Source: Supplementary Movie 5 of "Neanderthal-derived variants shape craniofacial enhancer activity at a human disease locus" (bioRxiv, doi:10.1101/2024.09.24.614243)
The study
EC1.45 is an enhancer cluster 1.45 Mb upstream of human SOX9; its deletion is linked to Pierre Robin sequence, a jaw and palate disorder. The authors use zebrafish reporter lines to ask where and when it is active in the developing face, and whether three Neanderthal single-nucleotide variants affect its function.

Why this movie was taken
It is part of the basic description of the human enhancer's activity. A live, anaesthetised, PTU-treated embryo from Tg(HuEC1.45-P1P2:eGFP) crossed to Tg(sox10:mRFP) was filmed by spinning-disk confocal. Frames are maximum intensity projections, cropped from Supplementary Movie 4 to the developing palate region. Left: green, taken to be eGFP driven by the human enhancer. Middle: magenta, taken to be membrane mRFP, marking cranial neural crest and precartilaginous condensations. Right: merge; the white arrow marks a site of interest in the embryonic palate (ethmoid plate). The colour key and view are not stated for this movie. One z-stack every 60 min; printed clock 58 to 97 hpf (hours post fertilisation). Scale bar 20 µm.

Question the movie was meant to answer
Where is the enhancer reporter signal in and around the developing palate region, how does it relate to the sox10 reporter, and does this change over time?

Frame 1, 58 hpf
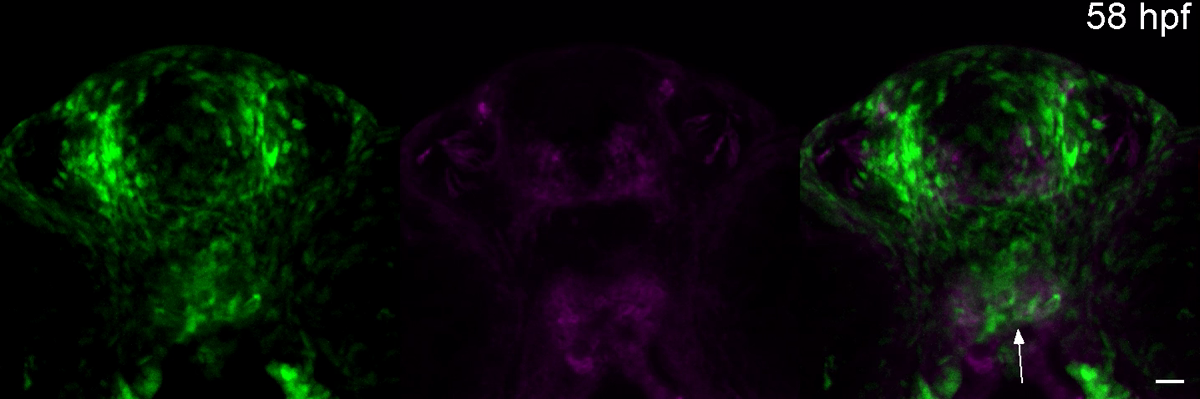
The zebrafish palate, or ethmoid plate, is a sheet of cartilage built by cranial neural crest: frontonasal cells supply its middle and maxillary-stream cells its sides (PMC7774891). In other work, the paired trabeculae behind it meet at about 48 hpf and the plate then fills with cells until about 72 hpf (PMC3426487). SOX9 dosage matters for cartilage formation, which is why loss of a distant enhancer could disturb jaw and palate. Here eGFP reports where the human EC1.45 sequence can drive transcription, although stable eGFP can outlast enhancer activity. The sox10 mRFP outlines crest derivatives and precartilage, so the two together ask whether the enhancer acts in palate progenitors, finished cartilage or neighbouring mesenchyme.

At 58 hpf the enhancer is already active well beyond the palate. The strongest eGFP cells, many of them elongated, form two bands beside the rounded anterior midline region, next to paired lateral structures that are probably the olfactory organs. Weaker, spindle-shaped cells, probably mesenchyme, link these bands to the arrowed palate site, where a few brighter cells sit in a diffuse patch. Two more bright masses just enter the rear of the view; in the wider view of this embryo they lie beside the forming Meckel's cartilage. mRFP at the palate is faint but already two-lobed, with a fork behind it where the trabeculae diverge, and no ordered stacks, consistent with an early condensation. The reporters overlap only partly, and projection through depth cannot prove they share cells.

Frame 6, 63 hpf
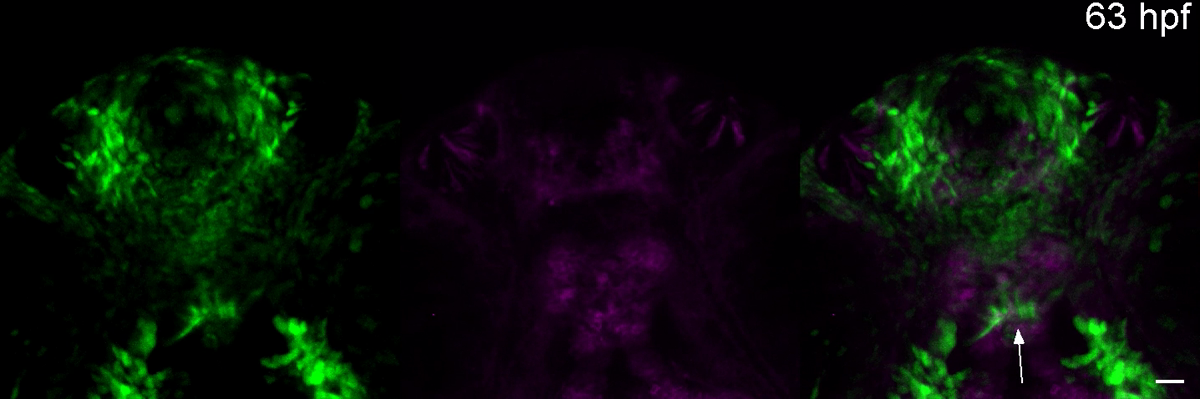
At the arrowed palate site, the enhancer-active cells are separating from the frontonasal eGFP domain and becoming organised. At 58 hpf they were scattered along the edge of a diffuse patch; by 61 hpf they form a short row of elongated cells, roughly parallel to one another, with a tapering extension on one side, and this row is more compact by 63 hpf. The eGFP-lit area at the site falls by more than half. The gap between the row and the more anterior patch dims from nearly three quarters of that patch's brightness at 60 hpf to about a third at 63 hpf. Gathering and alignment of precartilage cells would explain this, but at hourly intervals a change in which cells express eGFP, or tissues sliding past each other in depth, could look similar.

The sox10 mRFP domain becomes more distinct, with rounded clusters in the plate and two faint trabeculae behind it. eGFP is concentrated where these meet the plate rather than throughout the domain, so the enhancer probably marks only a subset of cells there. The strong eGFP masses beside Meckel's cartilage, with little mRFP, extend further into view, at least partly through growth and forward movement of the jaw. The bands near the olfactory organs persist.

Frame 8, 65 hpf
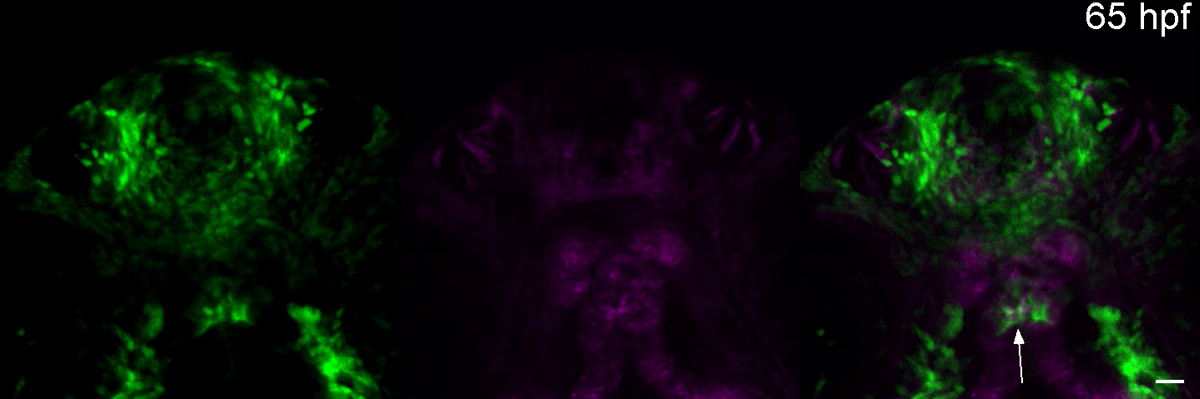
The palate skeleton is taking a more definite shape and its first cartilage order appears. The two anterior lobes, central cluster and diverging trabeculae, the rods that support the forebrain, are all clearer than at 63 hpf. By 64–65 hpf fine bands cross the trabeculae, most clearly on one side, as expected when precartilage cells flatten and intercalate into stacks. Matrix-forming precartilage may be consolidating, though a shift in depth could also sharpen it.

The enhancer-active row lies at the back of the central cluster, where the trabeculae meet. It is now almost cut off from the anterior eGFP mesenchyme, as the gap falls to about a tenth of that mesenchyme's brightness. The row stays compact and overlaps mRFP more clearly, while its tapering extension shortens, perhaps as a cell retracts or leaves the projected depth. Most of the mRFP-positive lobes and trabeculae have little eGFP, so sox10-lineage identity alone is evidently not enough for strong reporter signal. Near the olfactory organs, the bands persist, with more rounded eGFP cells at their inner edges; hourly sampling cannot distinguish movement, rounding or new expression.

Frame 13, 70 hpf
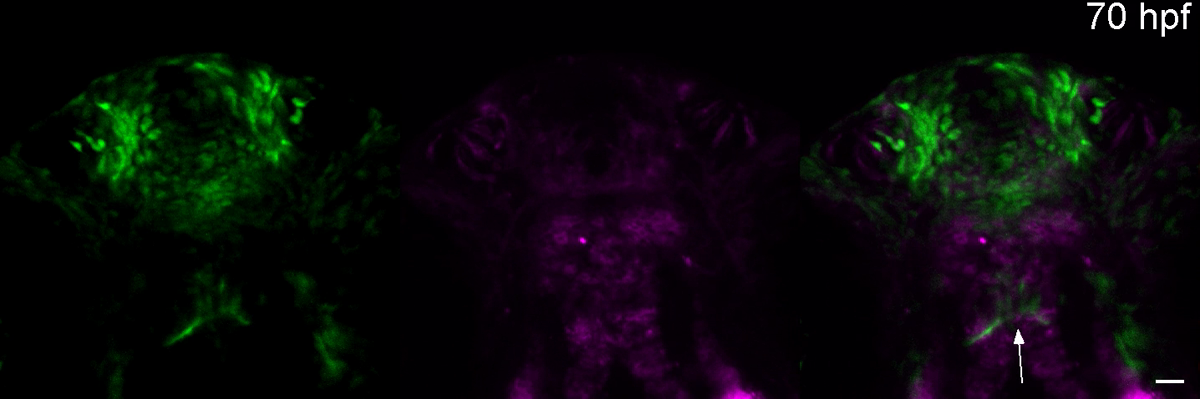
The ethmoid plate is lengthening and consolidating, while its enhancer-active cells change from a compact row into a thin arch along its posterior edge. The mRFP-positive lobes advance by about 15 µm toward the anterior mesenchyme while the fork of the trabeculae does not, and lobes and central cluster form a broader, more continuous plate; growth and head tilt could both contribute. Within it, the eGFP row loosens and dims by 68 hpf, and the lit area nearly halves by 70 hpf. An elongated eGFP process reappears at 66 hpf, angles over one trabecula, and is sharp by 69–70 hpf, with a shorter partner opposite.

The process returns on the side where the earlier extension shortened, which weakens the retraction reading. Flattened cells at a cartilage border are probably perichondrial or adjoining connective tissue, with reporter activity fading in the maturing plate; cell rearrangement is also possible. The masses beside Meckel's cartilage stay bright to 68 hpf while the row dims, arguing against general bleaching. Their sharp fading at 69–70 hpf, almost complete on one side, is a change of projected depth, because in the wider view of this embryo they remain just as bright. The olfactory bands persist but are receding: they are shorter, and one has lost about a fifth of its brightly lit area.

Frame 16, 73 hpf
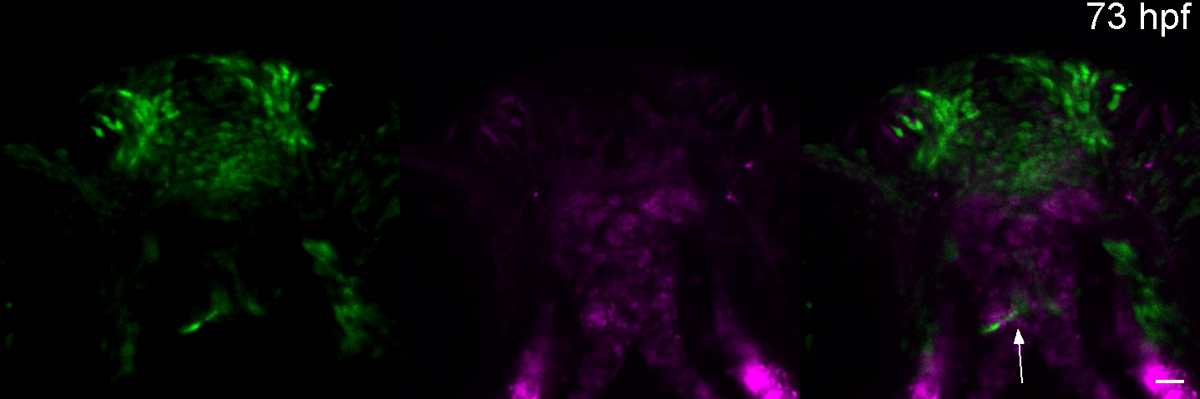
The ethmoid plate keeps maturing as cartilage while enhancer-active cells become sparser at its posterior edge. The mRFP-outlined cells fill the area between the anterior lobes and the trabeculae more evenly, many with rounded outlines, as expected of young chondrocytes, and the plate's front advances by a further 15 µm or so, meeting the anterior eGFP mesenchyme. The eGFP arch thins near the midline by 71–72 hpf, leaving two separate arms. By 73 hpf one arm is faint, while the other remains a short, bright, elongated process at the junction of plate and trabecula. Its persistence suggests a stable border cell or small group, probably perichondrial or connective tissue.

Because eGFP is usually long-lived, enhancer shutdown alone would not readily dim the arch within three hours; rearrangement or a depth shift probably contributes. The masses beside Meckel's cartilage return on both sides by 71 hpf, supporting the view that they had left the projected depth. They run beside strengthening posterior mRFP tissue, which could be Meckel's cartilage itself or the palatoquadrate beneath it. Anterior mesenchyme stays active, but the olfactory bands continue to lose brightly lit cells, by roughly a quarter to a third since 70 hpf.

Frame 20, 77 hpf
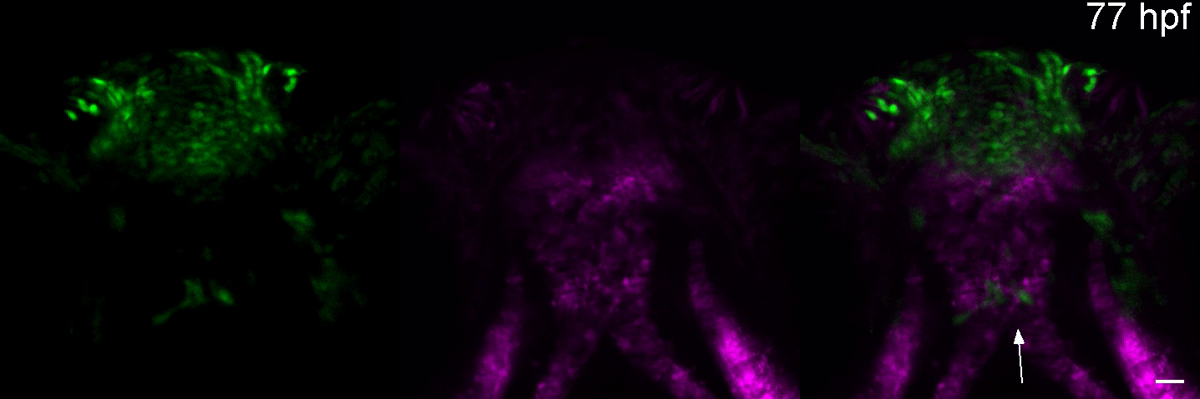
The palate skeleton is extending and gaining its architecture of stacked cartilage, while a small enhancer-active population persists where the plate meets the trabeculae. The plate's front advances by about 15 µm, roughly twice as far as the fork. The trabeculae keep the crosswise banding seen since 64–65 hpf, and flanking mRFP tissue now resolves into tapering rods with similar striations and free anterior tips, probably the pterygoid processes of the palatoquadrate. Growth or a depth shift could expose them.

The arm that looked faint at 73 hpf sharpens into a compact eGFP spot, so it had not been lost. The opposite process dims by about half between 73 and 76 hpf but keeps nearly its full reach, so it fades in place rather than retracting. Both arms stay at the junction as the tissue drifts past the fixed arrow, as expected of resident border cells.

The masses beside Meckel's cartilage nearly vanish at 74 hpf and partly return by 77 hpf, although in the wider view of this embryo they stay bright throughout, so these are depth shifts. The part still seen caps and borders one rod. Anterior mesenchyme stays eGFP-positive up to the plate's mRFP-rich edge, with little overlap, while the olfactory bands lose another third to a half of their brightly lit area.

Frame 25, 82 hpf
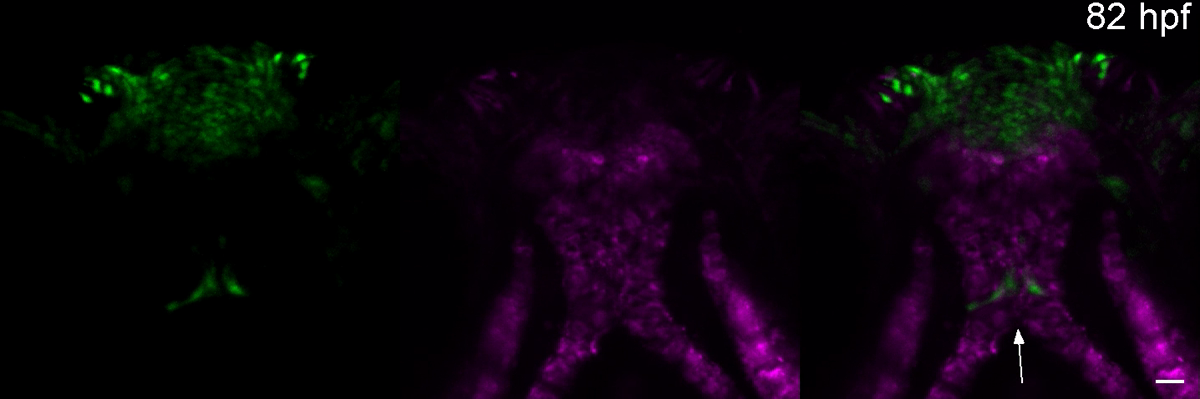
The frontonasal enhancer domain collapses while the ethmoid plate pushes forward beneath it and the cells at the plate's rear settle into a paired set. The olfactory bands shrink from about 50 µm to little more than 20 µm, leaving small clusters of very bright rounded cells at the inner edges of the olfactory organs, while the midline mesenchyme dims only slightly. The plate's anterior edge advances by roughly 15 µm, and the eGFP-positive mesenchyme ahead retreats with it, but the fork and the junction cells also advance by 6–7 µm, so net lengthening is at most about 10 µm. Anterior growth plus chondrocyte rearrangement would explain this, although head tilt could contribute. Cross-striations run more clearly through the trabeculae and single-file pterygoid tips, supporting stacking.

At the junction, the scattered eGFP cells sharpen by 81–82 hpf into two wedges meeting near the midline, one with a long process, and their signal recovers from a low at 77–79 hpf. The process crosses the root of a trabecula just anterior to the fork, so these cells may lie on the cartilage surface rather than only along its edge.

The eGFP patches near the rod tips fade as the rods dim, then partly return as the rods brighten, again favouring depth shifts.

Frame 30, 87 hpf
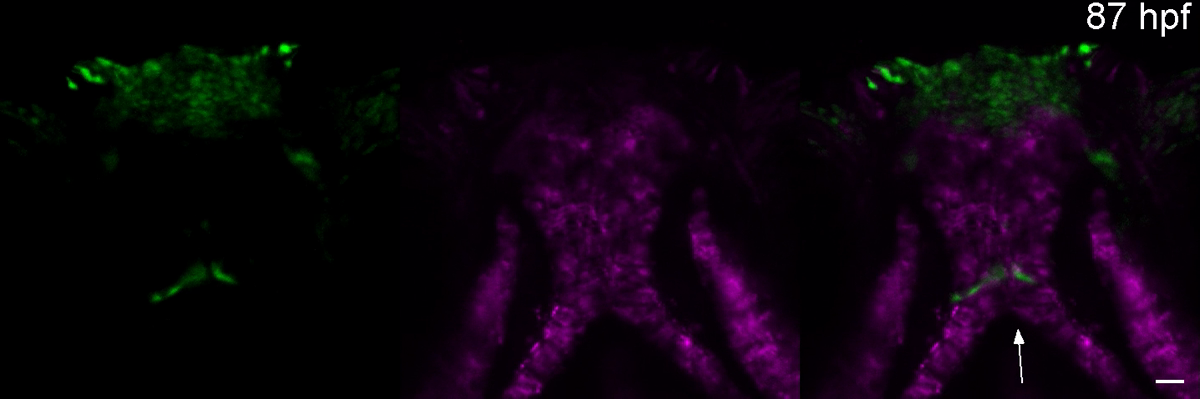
The enhancer-active cells at the rear of the ethmoid plate keep their place but flatten. The two wedges of 82 hpf gradually lose their anterior-pointing parts and become, by 85–87 hpf, two slender arms meeting at a narrow midline gap. The longer arm reaches the outer side of one trabecular root, while its partner stays short. Together they cross the cartilage parallel to its posterior margin, as expected of a thin sheet of perichondrial or connective-tissue cells draped over maturing cartilage, though tilt could also flatten the projected shape. Near-constant eGFP argues for the same resident cells.

The arms, fork and anterior plate edge advance together by roughly 10 µm, so this is mostly drift or whole-head growth, with no clear further plate lengthening. The eGFP-positive mesenchyme ahead narrows, perhaps compressed by the plate or partly leaving the imaged depth. Chondrocyte outlines sharpen in the trabecular roots and pterygoid rods, supporting continued stacking. eGFP near one rod tip dims at 84 hpf, then returns, again suggesting a depth shift.

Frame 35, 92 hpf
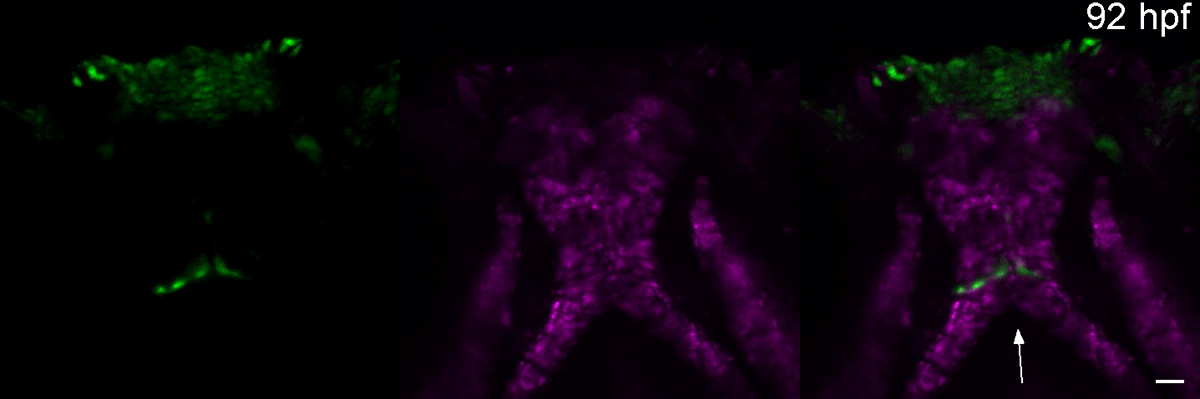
The palate has entered a steadier phase, with enhancer reporter strengthening in the same small population where the ethmoid plate meets the trabeculae. The two eGFP-positive arms persist from 87 to 92 hpf, still crossing the cartilage with a narrow gap at the midline. The longer arm keeps its reach and narrows at its inner end, but its eGFP rises by about half and its separate segments merge into a continuous, beaded line, brightest toward the outer end. The shorter arm tapers a little further outward over its trabecular root by 91 hpf. Flat perichondrial or connective-tissue cells drawing out over the cartilage could produce this shape, and the rise could mean continuing enhancer activity; a small depth change that brings the cells into better focus could do both. It cannot be general brightening, because the frontonasal signal falls over the same hours.

The fork, arms and anterior plate edge again advance together, by only several micrometres, so little net lengthening of the plate is evident. Chondrocyte outlines stay distinct in the plate and trabeculae, with almost no eGFP. The midline anterior mesenchyme keeps its brightness but forms a slightly shallower band, continuing the earlier narrowing.

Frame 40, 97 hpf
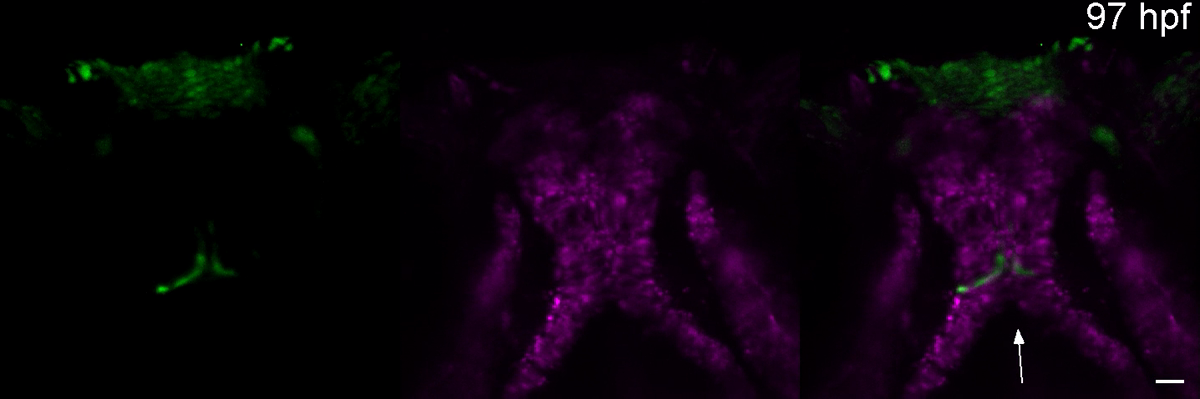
The enhancer-active cells at the rear of the ethmoid plate stay in place to the end of the movie, but their inner ends now turn forward along the midline. From about 93–94 hpf the two inner ends lengthen anteriorly as a pair of parallel limbs, fainter toward their tips, still separated by a narrow gap, with an isolated eGFP spot just ahead. Cells may be extending along the plate's midline surface, or a slight tilt may expose parts already there. The second is quite possible: the wider view of this embryo shows a brighter midline chain of eGFP cells where that spot lies, so the palate projection may be catching the fringe of a population at another depth. The return of these forward-pointing parts weakens my 87 hpf reading of lasting flattening. The longer arm also becomes smoother, with a bright outer end, so its beading was not progressive fragmentation.

The mRFP-positive plate, trabeculae and pterygoid rods barely change, and their chondrocytes remain almost free of eGFP. The anterior mesenchyme keeps its brightness in a shallow band, and only small bright clusters remain of the olfactory bands. Over the whole movie, reporter signal at the palate narrows from a scattered population to a few cells, probably perichondrial or connective tissue, bordering sox10-positive cartilage.

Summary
Cranial neural crest builds the ethmoid plate, the zebrafish palate, from condensations that mature into stacked chondrocytes. eGFP reports activity of human EC1.45, with a lag because eGFP is usually long-lived. At 58 hpf, the enhancer reporter is broad, with bands beside the probable olfactory organs, spindle-shaped mesenchyme and a diffuse patch at a two-lobed palate primordium. By 63–65 hpf, palate cells have separated from the frontonasal domain as a compact row behind the central mRFP cluster, and the trabeculae show their first cross-bands. By 70–73 hpf, the row becomes an arch and then two arms, as the plate fills in. The plate's front advances most between 65 and 77 hpf and little after 87 hpf. The eGFP-positive cells persist as a pair near the trabecular fork, dim at 77–79 hpf, strengthen by 91 hpf and show forward limbs by 97 hpf. Midline anterior mesenchyme stays positive but narrows. The olfactory-side bands shrink throughout, from about 85 µm to small bright clusters.

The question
The movie answers partly. Location and change are clear: palate reporter signal narrows from a broad patch (58 hpf) to a row overlapping the rear of the mRFP cluster (65 hpf), then to a few cells crossing the plate–trabecula junction (77, 87, 97 hpf). Strong signal also lies in anterior mesenchyme and in masses that the wider view places beside Meckel's cartilage. The sox10 relationship is mostly complementary: differentiated plate and trabeculae contain little eGFP, and signals meet mainly at borders. Early separation of the row is compatible with frontonasal cells entering the palate, but no cell is followed. Whether the junction cells express both reporters or merely overlie cartilage cannot be resolved in projections. Depth shifts, eGFP persistence and one embryo also limit conclusions about when the enhancer switches off.

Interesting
First, the paired junction cells regain signal (79–91 hpf) and develop long arms and midline limbs (87–97 hpf). They could be perichondrium, tendon or ligament-like tissue, or perivascular cells. I am confident in their persistence, but not their identity; the limbs may partly be a midline population at another depth. Optical sections with scxa, perichondrial and vessel markers would test this.

Second, eGFP is scarce in maturing cartilage yet present in mesenchyme against its anterior edge (77–97 hpf). The enhancer may act before or beside chondrogenesis. The pattern is clear; its cause is uncertain, since eGFP-negative cells could have occupied the plate from the start. Photoconversion lineage tracing, with egfp, sox9a and col2a1a transcripts, would distinguish these.

Third, reporter decline depends on the tissue. Frontonasal signal falls by about 80% over the movie, while the masses beside Meckel's cartilage, followed in the wider view, increase until about 70 hpf and then fall only by about half. Their disappearance here at 74 hpf, and the small patches left near the pterygoid tips, are therefore views of one persistent domain through changing depth. Bleaching alone would not give this difference, but frontonasal tissue moving out of the imaged depth could contribute. egfp transcripts in each tissue at 58, 72 and 96 hpf would separate shutdown from movement.

